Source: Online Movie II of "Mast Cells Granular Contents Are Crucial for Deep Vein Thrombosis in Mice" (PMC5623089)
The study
The authors partially tie off (stenose) the inferior vena cava, the large abdominal vein, of living anaesthetised mice to model deep vein thrombosis, and ask whether mast cells have a role in it. They compare wild-type mice with Kit W-sh mutants, which lack mast cells.

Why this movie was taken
It is one of a pair of intravital fluorescence recordings of the vein, one per genotype, made 6 h after stenosis. This one is probably the Kit W-sh mouse. Only mice without a thrombus at that time were used. Fluorescent platelets appear bright on a dark background; the labelling method is not given in the main text. Single greyscale panel, 127 frames; frame interval, scale and flow direction are not stated.

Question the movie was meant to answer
How do platelets behave in the stenosed vein of this mouse: do they move, stay in place on the wall, or both, and in what proportion?

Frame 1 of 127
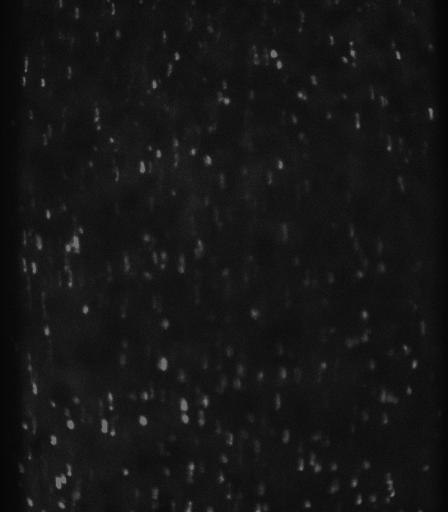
The vein is carrying scattered platelets rather than building a clot: the labelled cells lie singly or in small groups across its width, with no consolidated aggregate, as expected from choosing mice without a thrombus. In a healthy vein, platelets travel with the blood past an endothelium that gives them little to hold. From other work, stenosis slows and disturbs flow, and the stressed endothelium can release von Willebrand factor and expose P-selectin, which capture platelets and leukocytes. Mast cells in the tissue around the vein could strengthen this activation through histamine and other mediators. This mouse, probably a Kit W-sh mutant, would lack that input, so the test is how readily its platelets still settle on the wall.

Many platelets appear as faint streaks or broken vertical trains, all aligned in one direction that is probably the vessel axis, which suggests they moved during the exposure. Others are compact and bright, and could be adherent, slow, or simply better focused. The largest spots may be small platelet clusters or platelets attached to leukocytes, which carry no label of their own here. One frame cannot separate these possibilities or give proportions; a platelet that keeps its position in later frames would be evidence for adhesion.

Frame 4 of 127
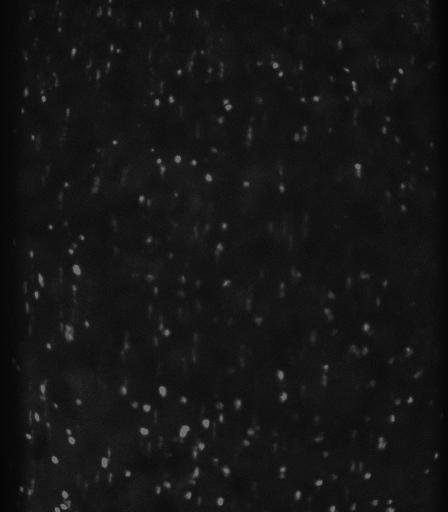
The platelets now separate by motion: most of the compact, bright ones are creeping along the vein, and about two dozen, under a tenth of the labelled spots, stay put. The creepers all advance in the same direction, probably with the flow, but at individual rates, some covering several times the distance of their neighbours. Whole-tissue drift would carry them equally, so this looks like rolling or slow travel near the wall. Probably brief bonds, such as P-selectin or von Willebrand factor with their receptors, form and break under flow, although slow near-wall flow alone could also produce it.

The stationary platelets hold position while others pass, the first evidence here for adhesion, if only over four frames. Most are small, but two rank among the brightest bodies in the vein. The faint streaks have no traceable successors, consistent with platelets in faster flow. In one pair low on the vein, the trailing body catches the slower leader and the two continue as one elongated spot, through contact or overlap. The larger creepers could still be platelet-carrying leukocytes.

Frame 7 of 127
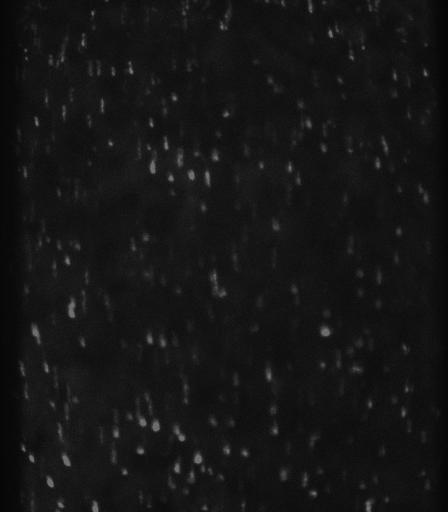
Blood flow in the vein quickens at the end of this interval, and the creeping platelets respond together. They advance in small, fairly even steps at first, then in the last frame most cover roughly three to four times their previous step and stretch into short streaks. About two dozen platelets, most of them small, stay in place apart from a slight recoil, sideways and against the flow, shared with the tissue, so the surge is not the vein sliding. It probably reflects a cardiac or respiratory pulse in caval flow; an uneven frame interval alone would lengthen the steps but would not make the tissue recoil.

The creepers' shared sensitivity to flow suggests that they are weakly tethered or merely carried near the wall, whereas the holders, now steady through the surge, look truly adherent. One correction: the pair that seemed to join has separated, the faster body pulling ahead of a nearly stationary one, so they overlapped or touched only briefly. No aggregate has formed.

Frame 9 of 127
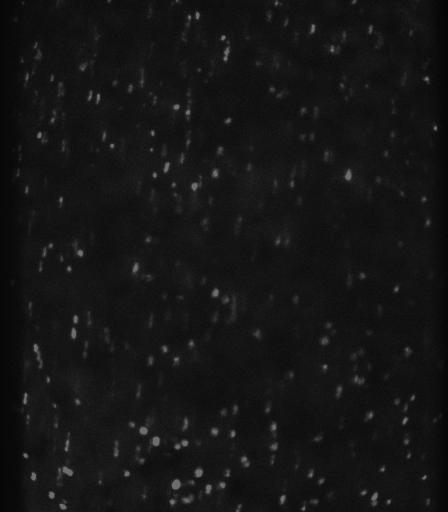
The flow surge has subsided and the creeping platelets have slowed with it. Most of the large bright bodies low in the vein take a shorter step into this frame than into the one before, and their streaked outlines have drawn in to compact spots. A speed that rises and falls within a few frames fits a cardiac or respiratory pulse and argues against lasting acceleration.

Individual differences persist: in one close pair, the trailing body overtakes a slower neighbour, and neither stops or captures the other. Elsewhere an elongated spot resolves into two bodies that drift apart. Contact or overlap is therefore not producing aggregates, perhaps because little integrin activation is available to bridge the platelets.

About two dozen holders have barely moved, strengthening the case for firm adhesion, but creepers clearly outnumber them. Some larger bodies now look rim-bright, which could mean platelets coating an unlabelled leukocyte, though image sharpening could give the same look.

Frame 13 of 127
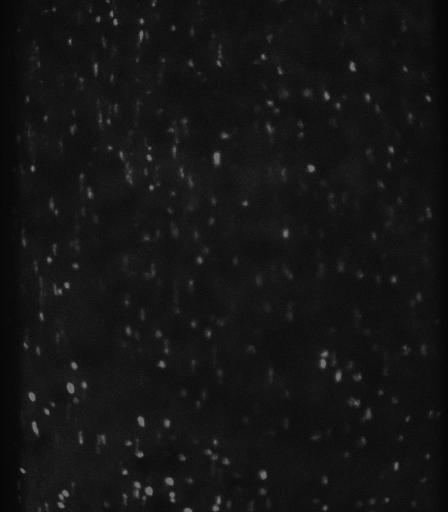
The creeping platelets travel slowly again, then jump together in the last frame, much as they did about six frames ago. A near-vertical pair close to one side of the vein takes short, even steps, then covers roughly three times that distance, and slower bodies nearby also lengthen their steps. The recurrence supports a rhythmic drive to caval flow, probably breathing or heartbeat, though two episodes are not enough to establish a rhythm. This time most outlines stay compact and some look larger, so the jump may partly fall between exposures; the tissue also recoils slightly, as it did at the last surge.

Throughout, the leader of that pair draws steadily away from its follower, so each body keeps its own speed, as expected from different heights above the wall or different bond numbers. About two dozen platelets hold through the jump apart from the tissue's shift and remain the candidates for firm adhesion; two sit beside the path of the travelling pair and are passed by others. Moving platelets still clearly outnumber them, and no aggregate has formed.

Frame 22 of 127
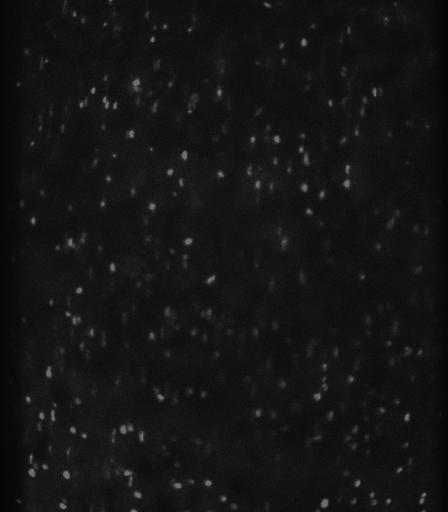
Blood flow in the vein surges a third time and subsides. Large bodies on one side of the vein advance slowly, jump and smear into tilted streaks midway through the interval, then become compact and slow again. Surges now recur roughly every six frames, so a regular breathing or cardiac drive is more convincing than an uneven frame interval, while the tilt suggests that the vein wall moves with each pulse.

The pair followed earlier keeps its ranking: the leader covers about a third more distance than its follower, while a smaller companion travels more slowly still. None stops, even in the slow phases. Such sustained, individual speeds fit rolling or near-wall transport, which this movie cannot separate.

About twenty platelets, most of them small, occupy the same places at both ends of the interval and are probably adherent, but travellers clearly predominate. No growing cluster has formed around them, so any wall activation here is too weak, so far, to recruit passing platelets visibly.

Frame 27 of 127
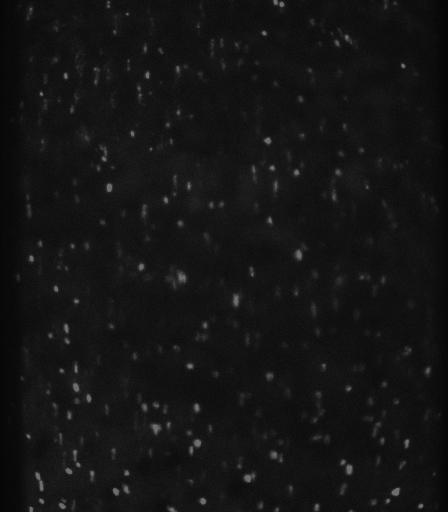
Most platelets keep travelling through this part of the vein, in a slow–jump–slow sequence. Labelled bodies take short steps, shift abruptly about midway so that most can no longer be matched individually, then creep again. This jump comes about six frames after the last, consistent with breathing or heartbeat driving caval flow. My earlier use of that regularity against uneven timing was too strong, because regularly missed frames would look similar; the streaking in earlier surges and the tissue's recoil at each one are better evidence for real acceleration.

After the jump, neighbouring bodies move steadily but at rates differing about twofold, still compatible with rolling or near-wall transport. One large body and its small companion advance side by side at matching speed before it, perhaps physically joined. Loose groups also move along, so they are not clots anchored to the wall.

About twenty platelets keep their places across the jump and are probably adherent, but remain a small minority with no visible build-up around them.

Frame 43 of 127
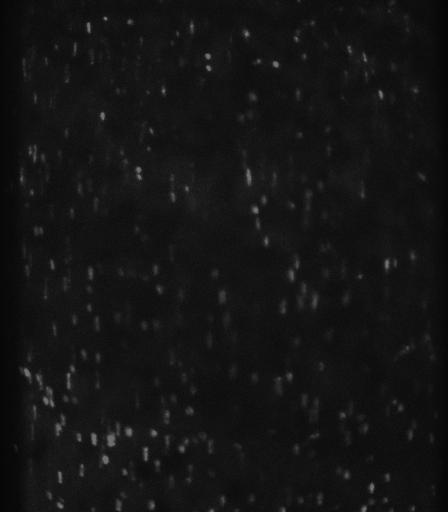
Platelets and the larger labelled bodies keep passing along the vein through two more surges, and blood flow surges a third time at the end of this interval. In a slow phase they advance at rates differing several-fold. Then they travel about four times as far into the last frame, and many lengthen into streaks while the tissue recoils. That supports real acceleration, on the six-frame rhythm seen before.

Near one side of the vein, two faster bodies appear to overtake a slower large one, forming a loose row that looks like a cluster. This is passing traffic, with no sign of capture. Fast and slow bodies speed up by similar factors. That leans toward free transport near the wall, because selectin rolling need not scale with shear: in a flow chamber, cells rolling on P-selectin first slow and then speed up as shear rises [PMC10164934]. Rolling is not excluded.

About eighteen platelets still hold their places and are probably adherent. Travellers clearly predominate, and no anchored aggregate is visible.

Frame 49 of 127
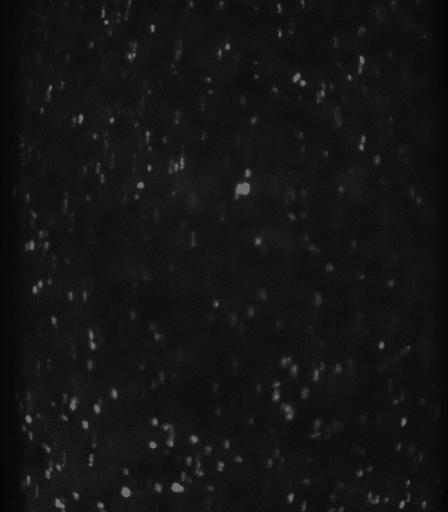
A large bright body, the best candidate yet for a platelet aggregate, comes into view near the middle of the vein late in this interval, but it is travelling rather than growing on the wall. Two smaller bodies approach along the same path, then the larger one appears at the next flow jump and keeps advancing afterward with a smaller companion. It could be clumped platelets, a platelet-coated leukocyte, or that pair merging or coming into focus; its abrupt appearance argues against gradual local recruitment.

Between jumps, two large neighbours low in the vein move steadily, one about four times faster. At the jump, once the tissue's recoil is allowed for, both lengthen their steps about four- to fivefold. A common response over such different speeds supports my earlier reading that these bodies ride the flow close to the wall.

About fifteen platelets hold, but most still travel, and no anchored clot is visible.

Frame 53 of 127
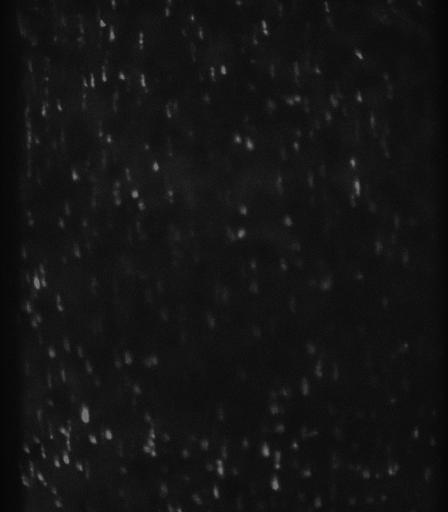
The body that looked like a platelet aggregate loses its bulk as it travels instead of growing: over the next two frames it shrinks to a small, partly divided spot, and ends as one compact body beside a fainter one. My earlier reading of a large clump now looks weaker; bodies overlapping or turning in the flow, or a loose clump coming apart, fit better, although a change of focus could also dim it.

Caval flow then surges again in the last frame, close to the six-frame rhythm. After three even steps, this body and several low in the vein travel about three times as far, many stretching into streaks.

One large body low in the vein barely moves throughout, apart from the shared sideways shift, so size alone does not predict travel. At the surge a loose string of bodies appears beside it, probably passing traffic; capture would require them to stay. A small, dim platelet near the opposite side also holds through the surge, one of about fifteen that are probably adherent. Travellers still predominate.

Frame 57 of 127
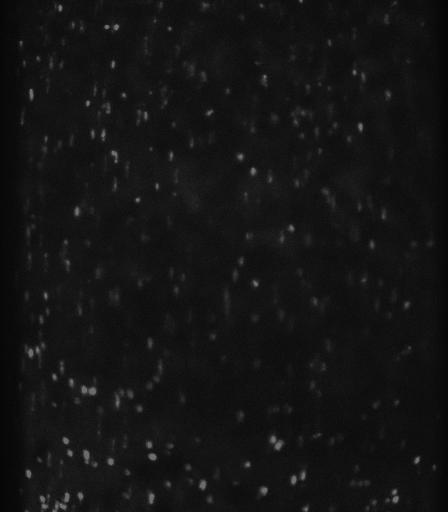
Caval flow has fallen back from the surge, and the travelling platelets keep slowing a little. Most of the drop comes within one frame; after that the average step shortens only by about a tenth, although the largest bright body on one side of the vein loses more of its speed as its streak draws in to a compact spot. A fast fall with a small tail fits a pressure pulse better than missed frames.

The string beside the slow large body has mostly cleared, supporting passing traffic over capture. That body still creeps forward, so it is slow near-wall traffic or loosely tethered, not fixed, and a faster follower is closing on it. Just upstream, a loose arc of slow bodies becomes more distinct and crowded as faster ones catch up. The whole row keeps advancing, so this is probably traffic bunching near the wall, or coming into focus along its curve, rather than an anchored aggregate.

About fifteen platelets stay in place, including dim ones near the opposite side. A brighter one toward the upstream end, where another draws alongside, barely moves. They are probably adherent, but travellers still predominate.

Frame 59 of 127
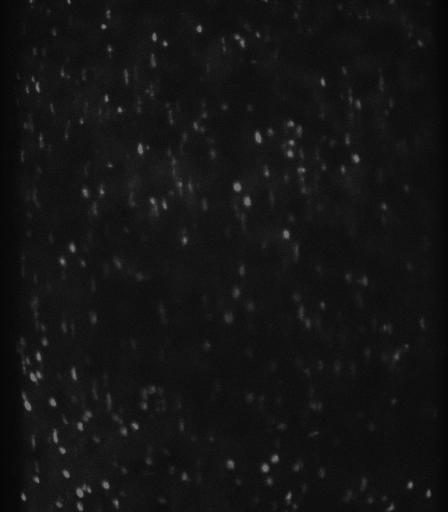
Caval flow surges again, six frames after the previous jump, and disperses the crowding seen last time. The travelling platelets first take short steps, then advance roughly four times as far into this frame. Several bodies near mid-vein accelerate by similar factors despite different speeds, which favours near-wall transport in the flow, without excluding rolling. Two large neighbours there keep almost the same spacing, so similar speed alone could make them look joined.

The loose arc stays recognisable through the slow step but breaks up at the jump, confirming passing traffic rather than an anchored aggregate. A faint ring of bodies now lies nearby: platelets around an unlabelled leukocyte, or a chance grouping of arc members.

The surge also frees a platelet: a small one on the opposite side of the vein, in place with only slight creep since the first frame, leaves its spot, and a body now lies just downstream, probably the same one. The bright small platelet toward the upstream end stays, slipping forward by a fraction of its own width, while its companion moves on, and about fifteen others hold. Adhesion is therefore real but limited to a small minority, some of it reversible, and even prolonged proximity does not visibly recruit a passing platelet.

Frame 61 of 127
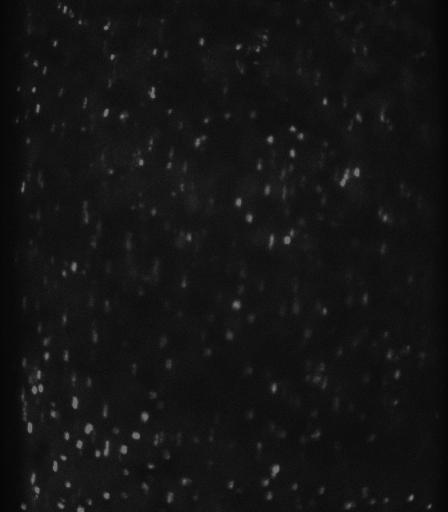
Caval flow has dropped back to its slow phase, and most platelets creep in step with it. Two large mid-vein neighbours take short steps, the second slightly shorter than the first, and nearly keep their spacing, while several streaks draw in to compact spots. Nearby, a slower body advances at less than half their pace, so speeds remain individual, as expected from different heights above the wall or different bonding.

The faint ring of bodies breaks up: one lower member barely advances and brightens, while others probably move well ahead. This makes a chance grouping more likely than my earlier suggestion of platelets around one leukocyte. Members of the former arc also continue at unequal rates. Close to one side of the vein, two adjoining bodies now look like one broad body while still travelling; overlap is as likely as attachment.

The small platelet near the upstream end does not advance at all in these frames and is probably adherent, and about fifteen dimmer ones, allowing for the tissue's shift, also keep their places rather than creeping slowly. Travellers predominate, without an anchored aggregate.

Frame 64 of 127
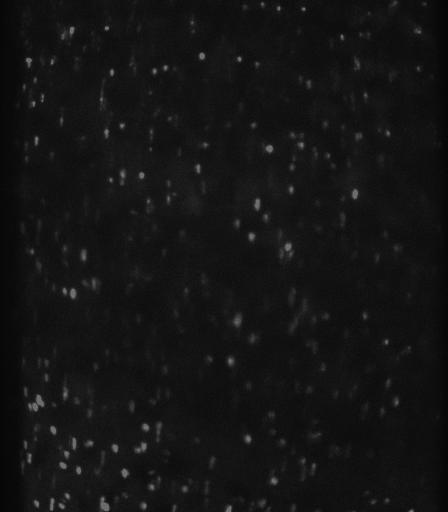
Caval flow stays in its slow phase, with no surge, and most platelets creep at steady individual speeds. A larger body near one side of the vein takes almost equal steps and passes its slower, smaller companion without carrying it along. Such even motion slightly favours near-wall transport over stop-and-go rolling, though short bond pauses could be missed between frames.

Further downstream, one bright body resolves into two: the slower barely advances, while the faster moves ahead and draws beside another traveller. They probably overlapped rather than formed a stable aggregate, and the new contact needs to persist before it counts as capture. In mid-vein, a large slow body advances at about a third of its neighbours' pace as fainter bodies gather beside it, perhaps just passing.

The small platelet near the upstream end keeps its position throughout while others move past, strengthening the case for firm adhesion. Several other small, apparently slow platelets do advance, but nearly twenty do not, about one in fifteen of all labelled spots. No anchored aggregate is visible.

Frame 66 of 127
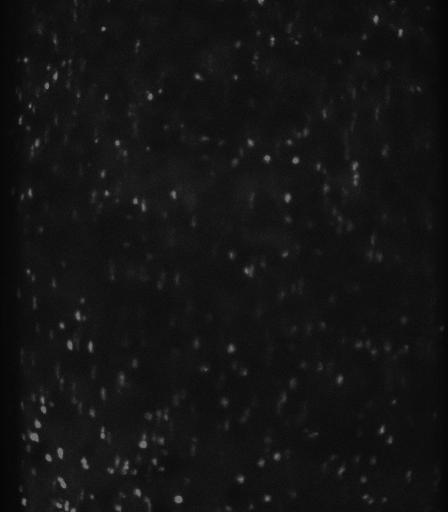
Caval flow surges again, seven frames after the last jump. Platelets first take short steps, then most of those I can follow advance about four times as far into this frame. The slightly longer gap suits a living rhythm such as breathing or heartbeat, though most outlines stay compact, so much of the acceleration may fall between exposures.

The slow mid-vein body also lengthens its very small step at least threefold once the tissue's recoil is allowed for, so it shares the common response and needs no bonds to explain it. The fainter bodies beside it are gone: they were passing rather than being captured. A tight trio along one side of the vein also advances and strings out, showing that its crowding was neither anchored nor cohesive.

The small upstream platelet holds through the surge apart from the shared shift, as do about a dozen fainter ones lower in the vein. Firm adhesion therefore withstands the surge but is limited to a small minority, and no holder visibly gathers a cluster.

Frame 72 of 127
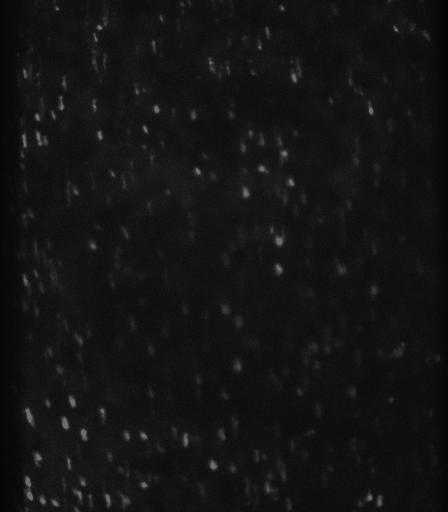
Caval flow runs through another slow phase and then surges, six frames after the last jump. Two large travelling bodies low in the vein take short, nearly equal steps and then advance about three times as far into this frame. Some neighbouring platelets stretch into tilted streaks as the tissue recoils, which again supports real acceleration.

In mid-vein, slow bodies follow one another in a short file at a smaller pace, nearly keeping their spacing, until the surge spreads them. Allowing for the tissue's shift, members of the file lengthen their steps by about the same threefold factor as the fast bodies. They were therefore not joined, and their proportional response favours transport deeper in the slow near-wall flow over bond-limited rolling.

The small upstream platelet is the exception: over these six frames, surge included, it slips forward by only a small fraction of its own width, in the way a bonded cell would. It and about a dozen fixed platelets elsewhere remain likely adherent. None has gathered a cluster, and travellers still predominate.

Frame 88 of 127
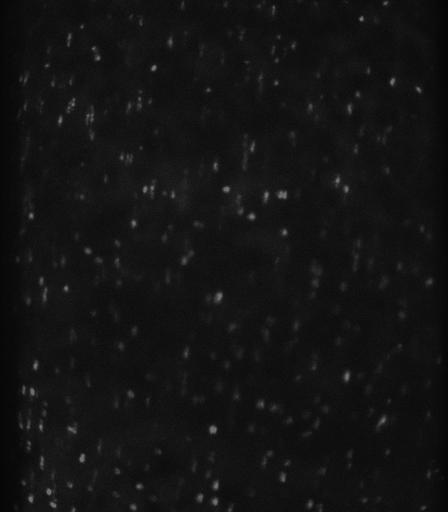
Caval flow passes through two more pulse cycles, eight and six frames apart from their predecessors, and platelets still pass through without building a clot. After the last surge, three large bodies low in the vein travel almost in formation with nearly equal steps until they leave the view. Their matched speed probably means a shared near-wall flow layer, because independent rolling bonds should make them pause and drift apart. Midway, travellers step about three and a half times their slow pace and smear into tilted streaks, settle again into short, even steps, then surge once more as the tissue recoils, and have slowed again by this frame.

The midway surge also ends a long hold. The bright platelet near the upstream end, which had stayed within a small fraction of its width, slips forward and is gone from its place within two frames. Bonds that slide for dozens of frames and then give way describe rolling or weak adhesion, unlike the even travel of its neighbours.

Loose rows of bright bodies keep reappearing across mid-vein with different members. The vessel's curve probably brings near-wall platelets into focus there, which fits the earlier arc better than local capture. About seventeen platelets keep their places to the end and are probably adherent. No anchored cluster has formed, and travellers still predominate.

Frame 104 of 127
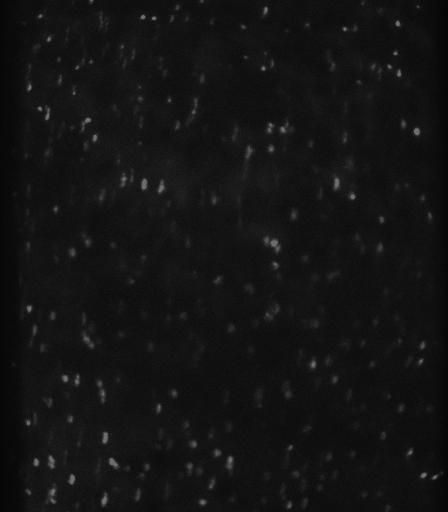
Pulsatile flow keeps carrying platelets through the vein 6 h after stenosis, while a few settle on the wall without starting a clot. Two flow surges fit the roughly six-frame rhythm, each lengthening travellers' steps about three- to fourfold with a tissue recoil.

Two captures stand out. In mid-vein, a dim spot that takes hold at the start of the interval keeps its place through both surges. Lower, on one side, a faint body creeps in midway, stops, brightens and then stays as others pass. Both are probably newly adherent platelets: they arrived within the movie, so they are not fixed tissue signal. With these, about fifteen platelets hold.

Near the upstream end of the low region, several labelled bodies draw together as one large, irregular mass, but it shrinks to a smaller, elongated body within three frames while still travelling. Overlap or a brief, weak contact is likelier than a stable aggregate. In mid-vein, two slow bodies are joined by others into a tight group by the end. It creeps at about half the speed of a nearby traveller, so it could be a loosely tethered platelet cluster or platelets on an unlabelled leukocyte, but it is not anchored. Whether it survives the next surge will test cohesion.

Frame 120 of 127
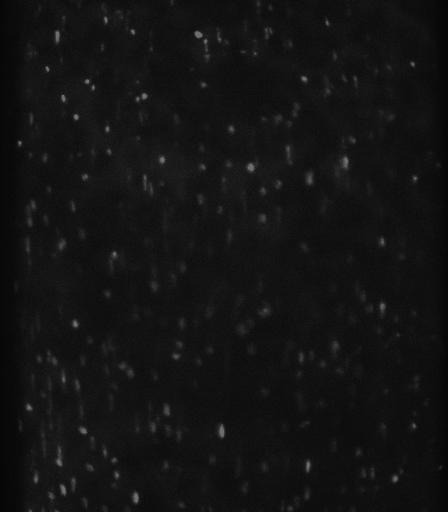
The vein continues to transport platelets rather than accumulate them, through three surges, and the tight mid-vein group fails its cohesion test. Around the first surge it gives way to a strung-out row of separate bodies, so loose traffic now fits better than a tethered cluster, though I cannot match every member.

One compact body hugging the side of the vein is traceable through the whole interval. It keeps its lateral position and never visibly stops, advancing in small, even steps and then three to four times as far at each surge. Further from that side, a large body changes pace in the same way while a faster follower draws level without being caught. These parallel responses favour slow transport in near-wall flow, although weak bonds could still contribute to the edge body's low speed.

About fifteen platelets stay in place, among them the two that settled earlier, one in mid-vein and one lower on one side. Near the upstream end a bright platelet arrives with the first surge and then all but stops, moving less in ten frames than a typical neighbour does in two. Wall capture therefore happens, but one by one and without recruiting neighbours. Travellers predominate, with no anchored clot.

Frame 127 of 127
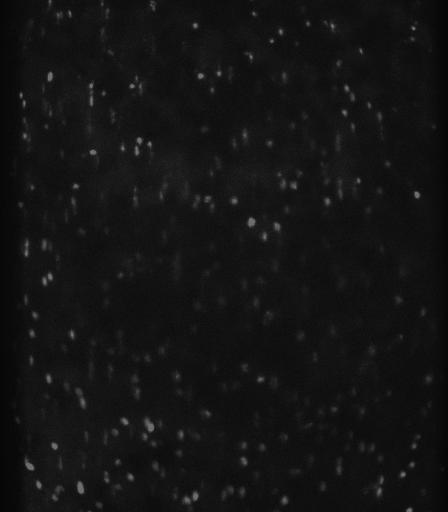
Caval flow ends the movie with another slow phase and surge, and the contrast between carried and held platelets is clear. A bright body near the upstream end, one hugging the side of the vein and a small one near the opposite side each creep evenly for about five frames, then take steps roughly three times longer or more over the last two. Their slow-phase speeds differ several-fold, yet their responses are similar. This favours transport in the slow flow layer at the wall, although weak rolling bonds remain possible.

Not all platelets follow. More than a dozen keep their places, and about ten of these have done so since the first frames once the tissue's drift is allowed for; they have dimmed, as fixed label exposed throughout would. The mid-vein platelet that settled during the movie is still there, and the slow one near the upstream end barely slips. These are the adherent fraction.

Bright bodies again gather in mid-vein in the last frames, too late to test their cohesion. Across the movie, most labelled platelets travel, a small minority stays attached, and no anchored clot forms. That fits weak wall capture in a mouse lacking mast cells, but attributing it to their absence needs the wild-type counterpart.

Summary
Six hours after stenosis, this vein still transports platelets and builds no clot. Most labelled cells move, all in one direction: faint streaks are probably faster platelets, while compact bodies creep at individual speeds, as expected close to the wall. The larger ones could be platelet groups or platelets on unlabelled leukocytes.

Flow is pulsatile. Every five to eight frames, on average about six (frames 7, 13, 53, 59, 66, 72 and the last two, among others), travellers step three to four times as far and then slow. The tissue recoils at these surges, so missed frames alone do not explain them. Breathing or heartbeat probably drives them; seconds cannot be given without the frame interval.

A small minority stays on the wall: about two dozen platelets at first, some fifteen later, most of them small. About ten keep their places from start to finish. Others change state: one lets go at the surge into frame 59, one settles in mid-vein near frame 88 and another lower near frame 98. A few slide very slowly.

Close encounters do not mature into aggregates: an apparent clump dwindles by frame 53, an arc seen at frame 57 disperses by 59, and a mid-vein group strings out by 120. No anchored clot forms by frame 127. Weak wall capture would fit a mouse lacking mast cells, but cause is untested here.

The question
Both behaviours occur, very unequally. Of roughly 270 spots detected per frame, about 18 (6–7%; range 12–28) are stationary once tissue movement is removed; the rest travel or are too fast to follow. Among compact bodies that can be followed over four frames, about one in six stays. These are estimates from one vein: the first proportion is lowered by background and brief fast spots, the second raised by losing fast platelets.

The platelets that settle or let go show that real adhesion occurs. Some of the sites occupied throughout could still be fixed autofluorescence. The later fall in holders may partly be dimming and drift out of focus.

In the paper's companion recording, probably wild type, labelled bodies are more crowded and nearly all creep forward together, about a fifth as far per frame as here. That points toward slower, more wall-bound traffic with mast cells present, but frame intervals and flow are not stated and each movie shows one vein, so the difference cannot be assigned to mast cells.

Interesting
1. At surges, slow and fast travellers lengthen their steps by the same factor, three to four, over about a tenfold range of speeds. This suggests transport in near-wall flow more than bond-limited rolling. Confidence: high for pulsing and proportionality, moderate for transport. Test: record ECG and breathing with faster imaging, then block P-selectin or GPIb.

2. A few platelets behave differently. One bright platelet near the upstream end crept only about three times its own width between frames 31 and 79, pausing for many frames, then came free at a surge. Such stop-and-go sliding suggests bonds that slip. Confidence: moderate, from a handful of cases. Test: the same blockers, following these cells alone.

3. Held platelets withstand surges without visibly recruiting passing ones, and the two that settle stay single. They may have too little activation to seed a thrombus. Confidence: moderate for the absence of recruitment, low for the reason. Test: image before labelling, stain von Willebrand factor and activated integrin αIIbβ3, label leukocytes (CD45, Ly6G), and compare both genotypes, including Kit W-sh mice given mast cells.

